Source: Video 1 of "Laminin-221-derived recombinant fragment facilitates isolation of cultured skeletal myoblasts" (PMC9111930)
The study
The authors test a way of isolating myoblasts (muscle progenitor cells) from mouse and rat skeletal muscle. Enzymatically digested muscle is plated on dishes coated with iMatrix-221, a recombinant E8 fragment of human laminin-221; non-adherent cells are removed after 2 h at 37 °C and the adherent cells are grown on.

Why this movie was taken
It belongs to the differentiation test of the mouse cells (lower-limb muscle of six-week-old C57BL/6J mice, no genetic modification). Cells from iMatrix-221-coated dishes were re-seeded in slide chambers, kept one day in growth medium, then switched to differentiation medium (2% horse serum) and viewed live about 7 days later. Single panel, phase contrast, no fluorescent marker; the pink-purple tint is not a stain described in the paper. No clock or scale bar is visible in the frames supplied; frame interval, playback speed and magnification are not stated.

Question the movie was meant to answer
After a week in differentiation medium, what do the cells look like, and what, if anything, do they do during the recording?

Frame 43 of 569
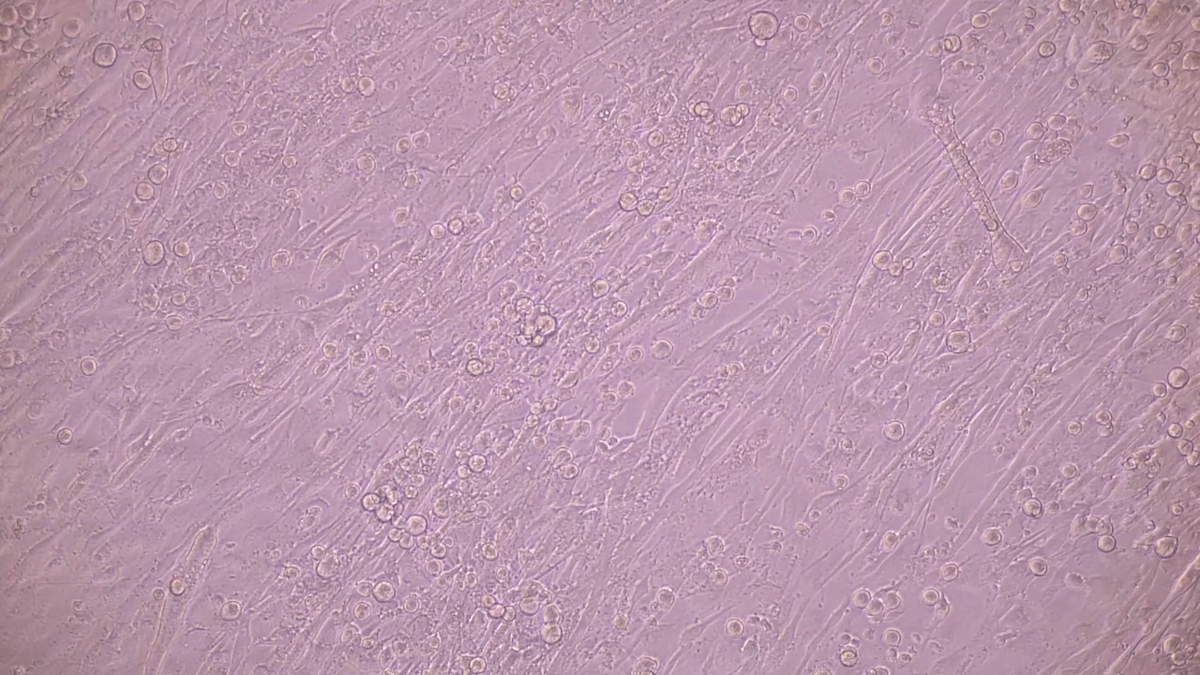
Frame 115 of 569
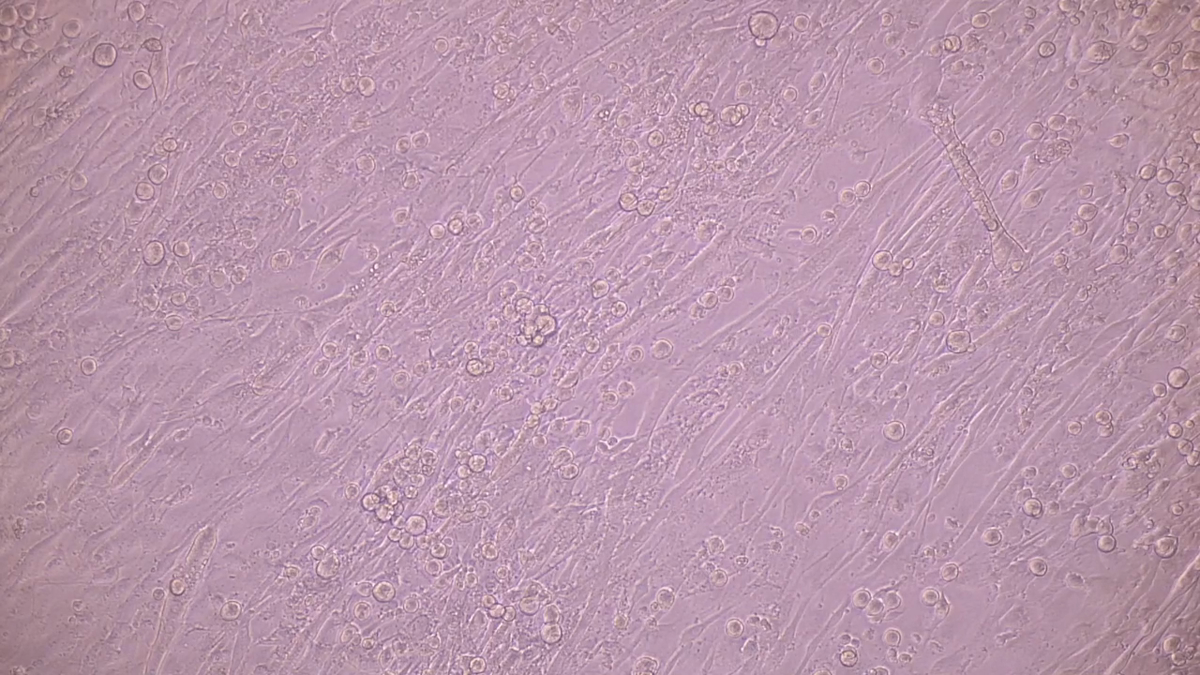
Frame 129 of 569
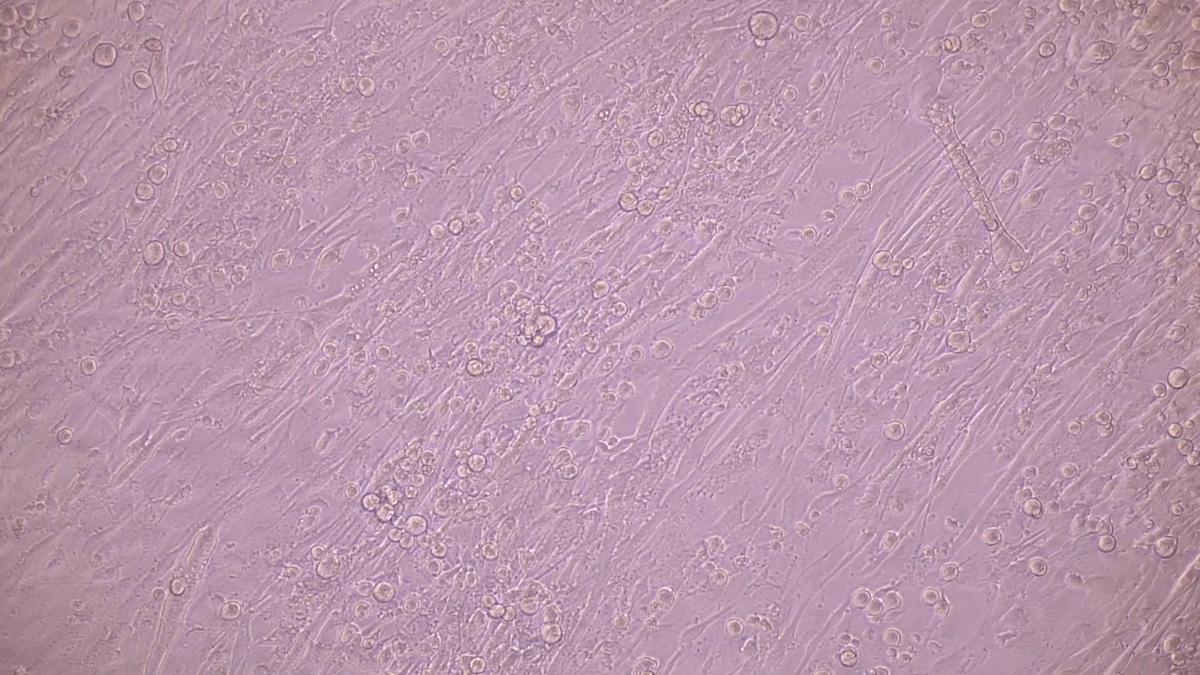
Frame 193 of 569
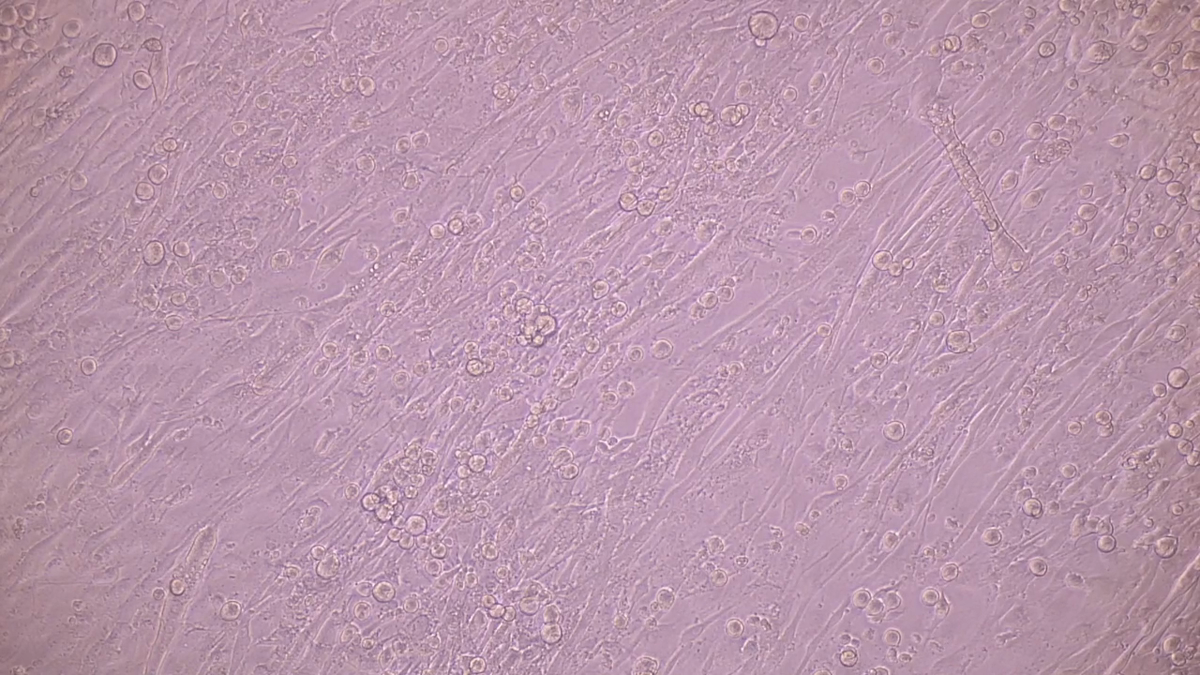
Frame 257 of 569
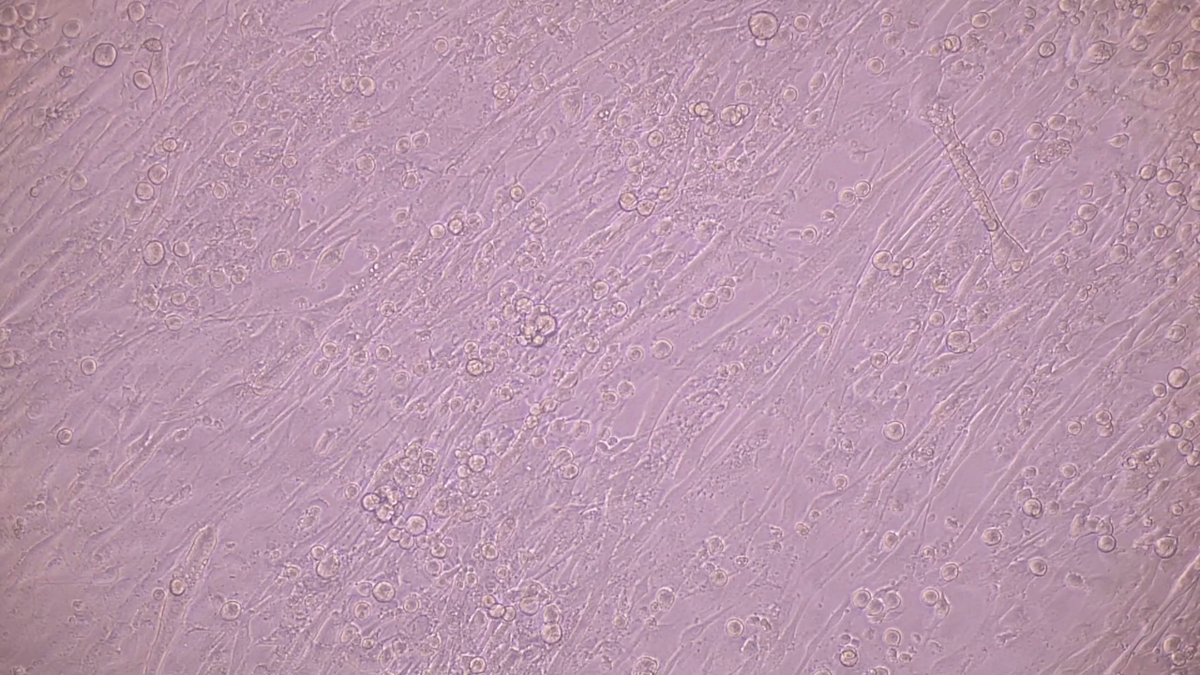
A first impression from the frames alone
Laminin-221-selected muscle progenitors have become spontaneously contractile muscle cells. The earlier frame-by-frame notes record abrupt, reversible shortening in several separate elongated cells: 23 twitches in the axis tube, 11 in the edge group and 7 in the overlapping unit. Neighbouring cells stay still, so this is not stage drift. Established knowledge: rapid repeated shortening with full relaxation needs sarcomeres and calcium cycling. Inference: these cells passed beyond alignment to working excitation-contraction coupling, with no nerve described. The sparse contact sheets alone do not show the twitches, and there is no comparison coating.

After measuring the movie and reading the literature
Cultured mouse muscle cells twitch by themselves
In this dish of mouse muscle cells, seven separate places twitch on their own and five of them visibly shorten from both ends, which is what the paper itself reports and what cultured muscle cells are long known to do.

What cannot be tested comes first. No inhibitor, calcium signal, staining of this field or second coating exists, so the movie cannot show excitation-contraction coupling, nor that laminin-221 causes contraction. What it can show is movement, and the movement is real.

Myoblasts that caught on the laminin-221 fragment were re-seeded, kept a week in low-serum medium and filmed live. The field lies still: drift is at most 0.04 px and three control regions give no events. Against this, seven units produce 64 twitches: axis tube 23, upper-left unit 16, edge group 11, overlapping unit 7, right unit 5, and two far-right tubes one each. The reader's counts hold exactly; the upper-left and right units were missed.

In 48 of 64 twitches, from five of seven units, the two ends move towards each other: 23 of 23, 7 of 7, 16 of 16, and both far-right twitches. Quiet frames in the last two sites show no such motion. The other 16 twitches do not meet this test: the edge group, cut off by the border, and the right unit move one way only, and the edge group's first twitch was not tested. The edge group probably shortens towards a centre outside the picture; the right unit may be pulled. A lower-left region that moves with the axis tube is most simply being tugged.

Units appear to keep their own time. With two spill-over peaks removed, the axis tube coincides with four others no more than chance. Edge against upper-left, and overlap against upper-left, coincide slightly more than expected, both p = 0.17. Weak coupling is therefore not excluded. Three units show bouts or long pauses, but without a clock these are not rates. A whole-field step at frame 301 has no displacement and looks like compression.

Fast local shortening with relaxation implies sarcomeres and calcium cycling by established knowledge; that is inference. Supporting staining comes from comparable cultures, where some cells formed multinucleated tubes positive for fast myosin heavy chain.

The source text cites this video as multinuclear cells 'showing spontaneous cell contraction'; none of its figures plots it. Nerve-free contraction of mouse myotubes is described elsewhere as known, and rat myotubes contract with recorded potentials, often in common bursts. What is left as new is only the count, place and timing of twitches in one clip.

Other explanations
1) Stage drift, vibration or focus change: drift at most 0.04 px, controls without peaks, different timing. About 1%. 2) Codec artefact: explains frame 301 and the baseline ripple, not inward motion in 48 twitches and 0 of 7 or 8 quiet frames. Below 1%. 3) Passive pulling by a neighbour: likely for the lower-left region, whose 19 events all pair with axis twitches, and open for the right unit; poor for the five units that shorten towards their middle. 4) Units trigger each other: axis versus edge, overlap, upper-left and right p = 0.97, 0.31, 0.73, 0.47 by circular shift. Edge versus upper-left coincide 4 times against 2.1 expected (p = 0.17), overlap versus upper-left 3 against 1.4 (p = 0.17). No coupling detected; weak coupling not excluded. 5) Smooth-muscle or other contractile contaminant: about 2%, from limb-muscle source and tube shape; not tested. 6) Triggered by light or handling: cannot be tested; would still be contraction but not spontaneous.

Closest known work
Nearest is the source, PMC9111930 (opened): same finding, in words, from the same video; only counts, locations and timing are added here. PMC6190753 (opened at passages): primary mouse myotubes contract without nerve, attributed to spontaneous calcium variation, citing earlier work; differs in electrical readout. PMC5095645 (opened at passages): primary rat myotubes contract spontaneously with recorded potentials; most cultures showed concomitant bursts, whereas no coupling was detected here. PMC7066178 (opened at passages): C2C12 and human myotubes on laminin isoforms including 221, receptor clustering; the passages found report no spontaneous twitching. PMC5154152 and PMC5023573, both opened at passages: laminin or laminin-peptide surfaces and differentiation; same remark.

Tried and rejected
Frame-difference peak detection failed on the axis tube (0 peaks) because near-duplicate final frames upset normalisation; replaced by difference from a resting frame with frames 563-569 dropped. Apparent axis-overlap coincidence (p = 0.036) disappeared after removing spill-over peaks at 207 and 276 (p = 0.31). Two-ended shortening was sought and not found in the edge group and right unit (a first run, a check, returned nothing). Top-right flicker gave no accepted peak and no contraction by eye. Weaker events in neighbouring regions (topL 2, topR 4, leftrow 6) were not counted as units, because many coincide with edge-group twitches and they may be pulled.

